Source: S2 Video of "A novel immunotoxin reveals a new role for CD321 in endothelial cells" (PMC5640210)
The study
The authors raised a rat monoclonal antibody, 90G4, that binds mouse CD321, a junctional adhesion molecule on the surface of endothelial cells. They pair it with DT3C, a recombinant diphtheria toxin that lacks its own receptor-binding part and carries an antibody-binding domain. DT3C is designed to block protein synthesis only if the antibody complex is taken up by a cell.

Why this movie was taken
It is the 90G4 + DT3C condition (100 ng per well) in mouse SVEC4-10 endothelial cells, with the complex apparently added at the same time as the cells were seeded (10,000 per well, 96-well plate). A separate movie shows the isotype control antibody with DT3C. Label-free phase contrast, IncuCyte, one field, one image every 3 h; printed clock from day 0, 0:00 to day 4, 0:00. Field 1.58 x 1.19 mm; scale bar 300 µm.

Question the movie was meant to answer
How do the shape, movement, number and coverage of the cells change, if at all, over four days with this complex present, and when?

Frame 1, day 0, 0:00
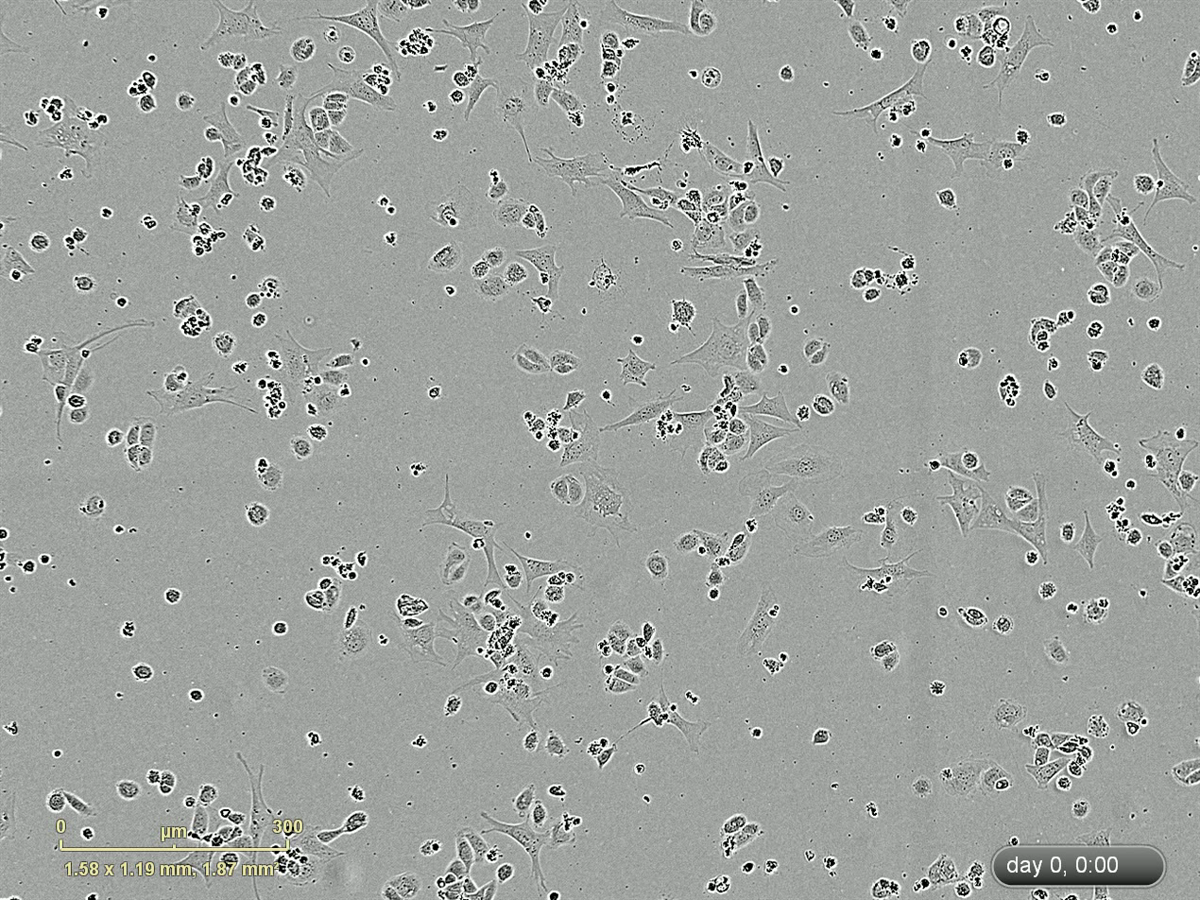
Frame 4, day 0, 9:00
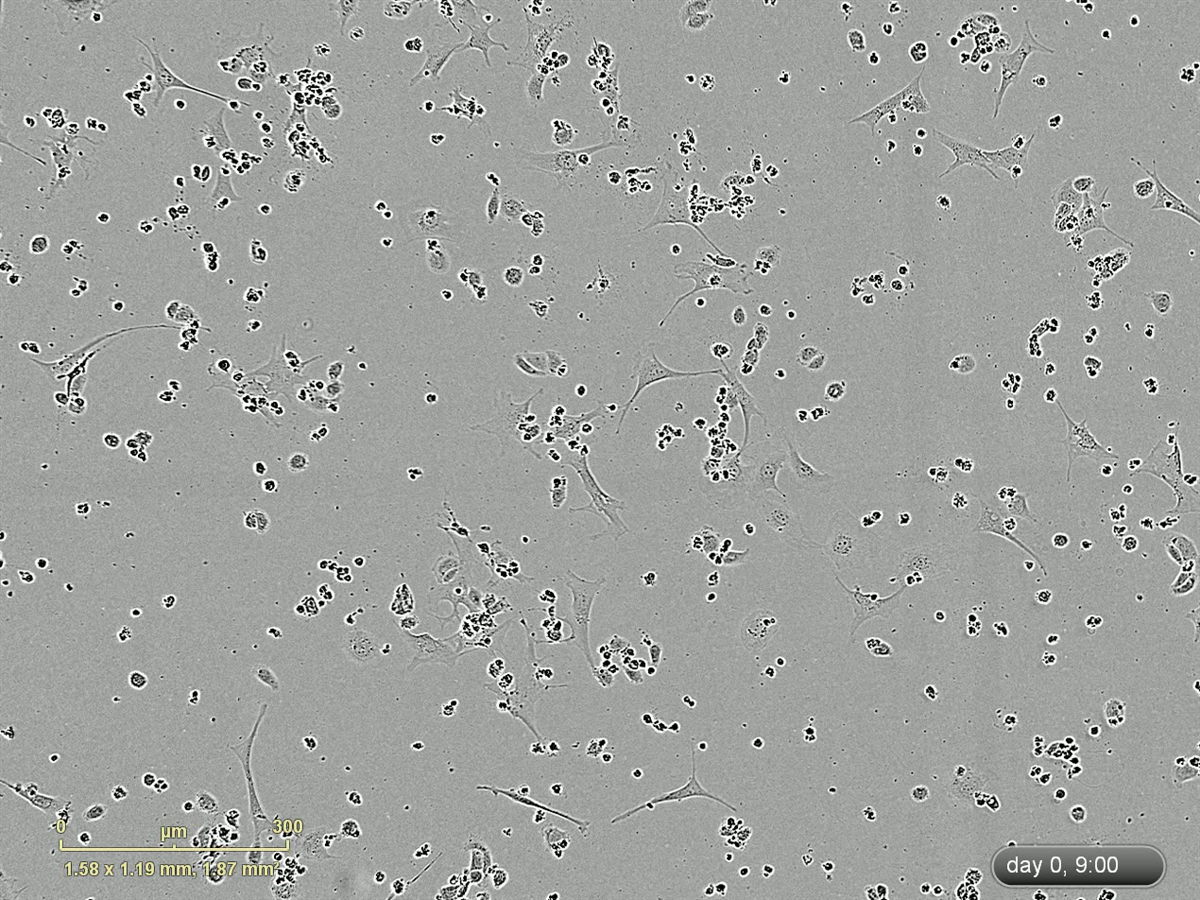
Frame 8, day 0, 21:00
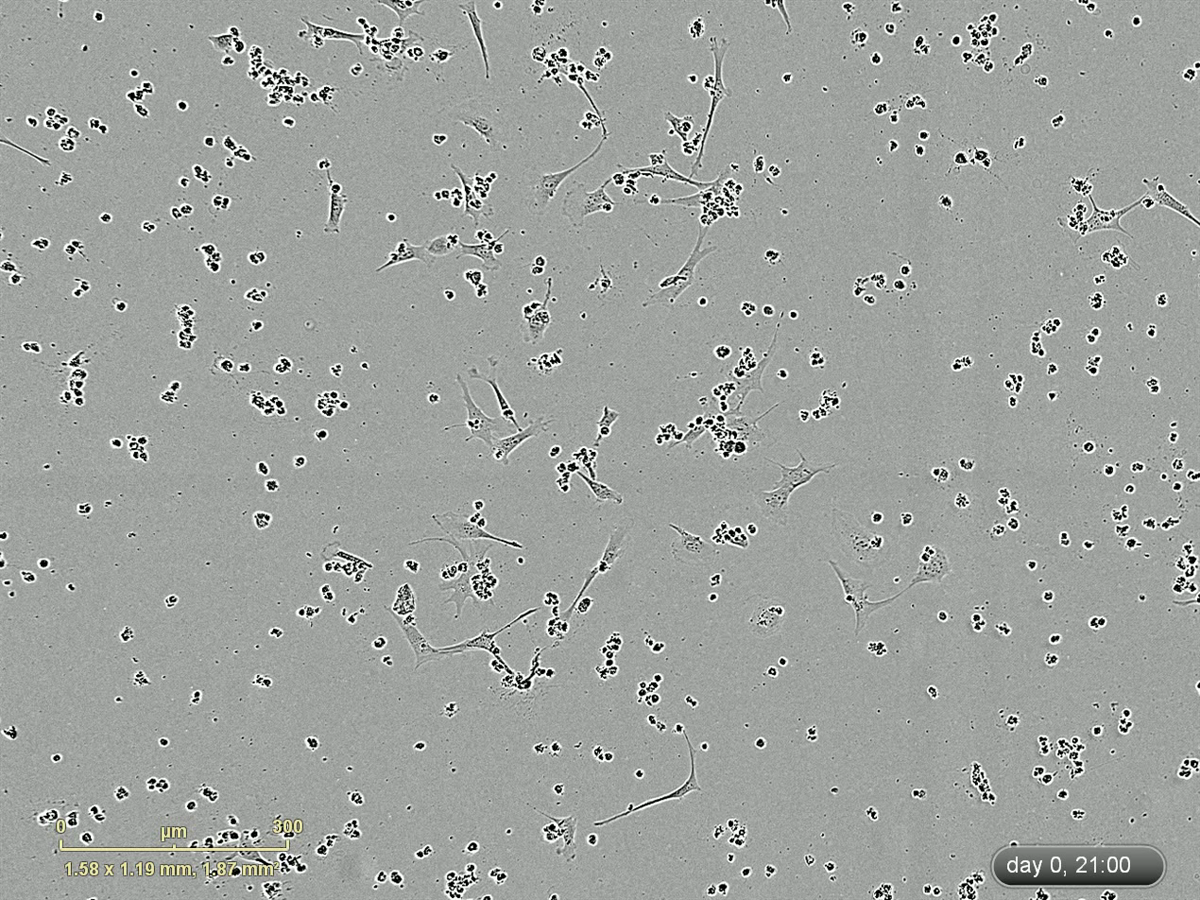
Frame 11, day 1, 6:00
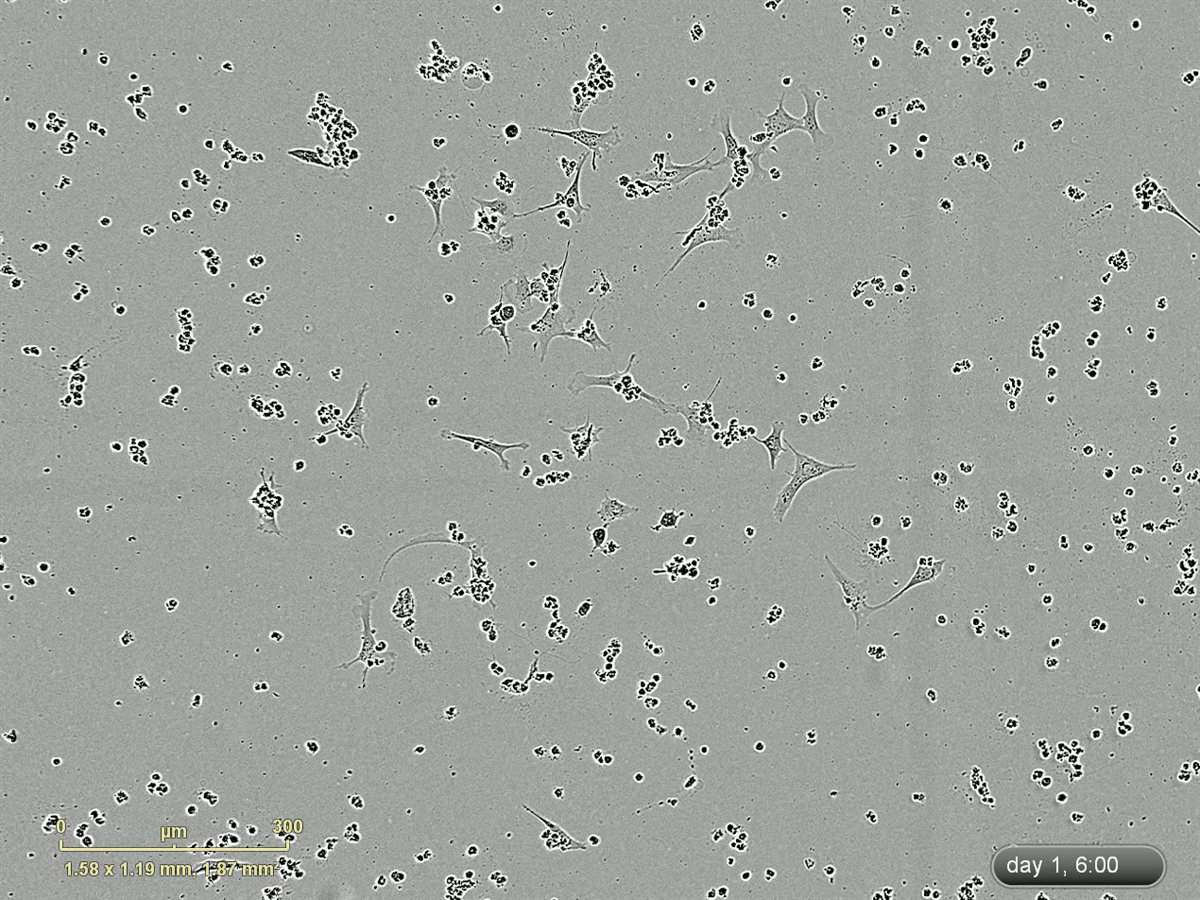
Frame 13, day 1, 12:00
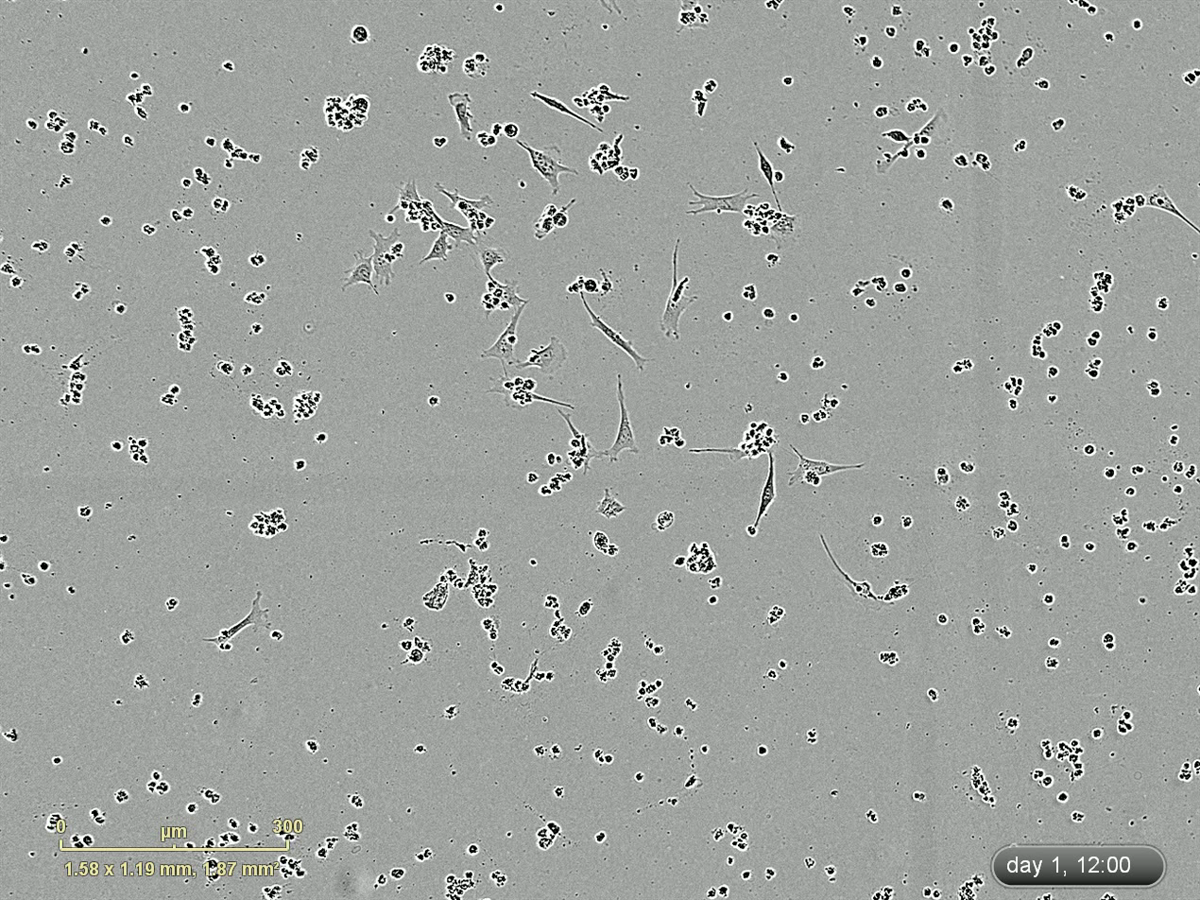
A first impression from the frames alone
Killing appears selective for the compact cell form, and the culture that re-expands is almost all stretched cells. Seen: at clock zero the compact ovals outnumber stretched cells. Almost all of them fragment in place by about 21 h. Stretched cells mostly die later, and those left after day 2 rise from about 30 to about 50-55 without restoring a cobblestone population. Established: immortalised endothelial lines can contain cells of different junctional or mesenchymal state, and CD321 belongs to the junctional programme. Inference: shape may mark CD321 level or complex uptake, so 90G4-DT3C would select a low-CD321, mesenchymal-like subpopulation. Compact cells could instead change into stretched ones, be more sensitive to translation block, or simply fail to spread while intoxicated.

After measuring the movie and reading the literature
Toxin spares some stretched cells, which then increase
In one filmed field, a toxin carried by an antibody to a cell-junction protein removed all 47 compact blood-vessel cells or small groups that could be scored within 30 hours, while some stretched, crawling cells remained and later increased; why they were spared was not tested.

The key comparison is incomplete. I followed the compact cells but could not follow all stretched cells, and those I followed in two outer regions, about eleven, died within 18 h, as fast as compact ones. Shape therefore does not predict survival everywhere in this field.

What is firm is the fate of the compact form. The culture starts as compact ovals and cobblestone groups plus stretched cells with processes. The isotype control has the same two forms and its compact cells build a sheet, so the toxin is not needed to produce the stretched form. With 90G4 and DT3C, 47 of 47 scorable compact sites were lost: half by about 12 h, 46 by 21 h, the last by 30 h. None clearly became stretched; in about six sites the fate is inferred because the cell had shifted.

Stretched cells persisted as a population. By eye they numbered about 50-60 at the start, 35 at 24 h, 25 at 48 h and 50 at 96 h, with almost no compact cells returning. Pairs and mitotic-looking cells suggest division, but entry from outside the field was not excluded, so "increase" is safer than "regrowth".

The second toxin movie, in which toxin came a day later, ends alike: a sheet at 24 h, stretched cells and debris by day 3. Its cells were not counted or tracked, and some may have changed shape.

The cause is untested. The paper offers two hints for the antigen explanation without joining them to survival. SVEC4-10 alone among five lines shows a clear low shoulder of 90G4 staining, though still far above control. Elongated SM22alpha-high cells look dimmer for CD321 than compact neighbours, and the text notes such a relation. Lower uptake by CD321-lower stretched cells is my leading account, at about 45%. Resistance to death, local position, and compact cells being already intoxicated remain open.

The paper says that the toxin kills migratory cells rather than sheets. The end states of both toxin movies point the other way; I did not count the early hours of S4 on which the claim may rest. The published confluency curve stays flat, perhaps because debris counts as coverage, and does not show the late increase.

The source is the only paper that I opened. Resistance to immunotoxins through weaker binding or uptake is a known kind (abstract), so this is at most a new case: one tracked field, single-observer counts.

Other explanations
1. Stretched cells have enough CD321 but resist protein-synthesis block or apoptosis, as reported for mesenchymal breast cells with other agents (PMC4322974, abstract). Fits delay and survival; no direct data. About 20%.
2. Position, local dose, density or migration decides survival, and shape only travels with it. For: survivors are central and top; stretched cells in the outer regions died with their compact neighbours. Against: compact cells in the centre were also lost (sites 16-29, 45, 46). About 15%.
3. Compact shape partly marks cells that fail to spread because they are already intoxicated. For: some frame-1 ovals are rounded or vacuolated. Against: healthy compact cobblestone cells in the isotype control; many S2 pairs look intact for 9-18 h. About 15%.
4. Compact cells convert to stretched ones. Against in S2: 0 of 47 clear cases, though cells that shifted leave a little room. About 5% in S2; open in S4, where cells flatten as neighbours vanish.
5. The authors' reading that the toxin kills migratory cells rather than those in sheets: not what the end states show, since crawling cells remain in S2 and the sheet is gone in S4. It was drawn from the earlier hours of S4, which I did not count.

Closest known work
Nearest paper opened: PMC5640210 (the source). Same cells and toxin; it reports the inverse relation of CD321 signal to shape and SM22alpha. What is left as new: compact sites lost in 47 of 47 while stretched cells persist and increase, and an end state opposite to the paper's migratory-cell selectivity.
No other paper was opened; the following are abstracts only.
PMC7408526: review of resistance to Pseudomonas-exotoxin immunotoxins, including binding and internalisation steps. Same general kind; other toxin and cells.
PMC4322974: mesenchymal breast cell subpopulation resists drugs and death ligands through Bcl-xL. Not an immunotoxin, not endothelial.
PMC3458050: EMT-like subpopulation within carcinoma lines resists treatment. Same pre-existing mixture; other agent.
PMC5738190: EMT-like pancreatic cells hypersensitive to a light-activated CD105 immunotoxin; opposite direction.
PMC7602748: DT3C screening overview; no shape-selective survival in the abstract.
Five title-and-abstract searches found no report for CD321.

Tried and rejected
Automatic segmentation: included debris and halos and merged cells; counts of 130 and 156 objects rejected. Drift, focus or brightness change as the cause: rejected. Frame 34: duplicate, excluded. Stretched form made only by the toxin: rejected, present in control. Position as the sole cause: weakened, not excluded. Fate tracking of all stretched cells: not done. Counts in S1, S3 and S4: not done. Pixel measurement of Fig 4: not possible, files not available to the script. After the first hand-in no tool calls remained, so no missing test could be added; claims were narrowed instead.

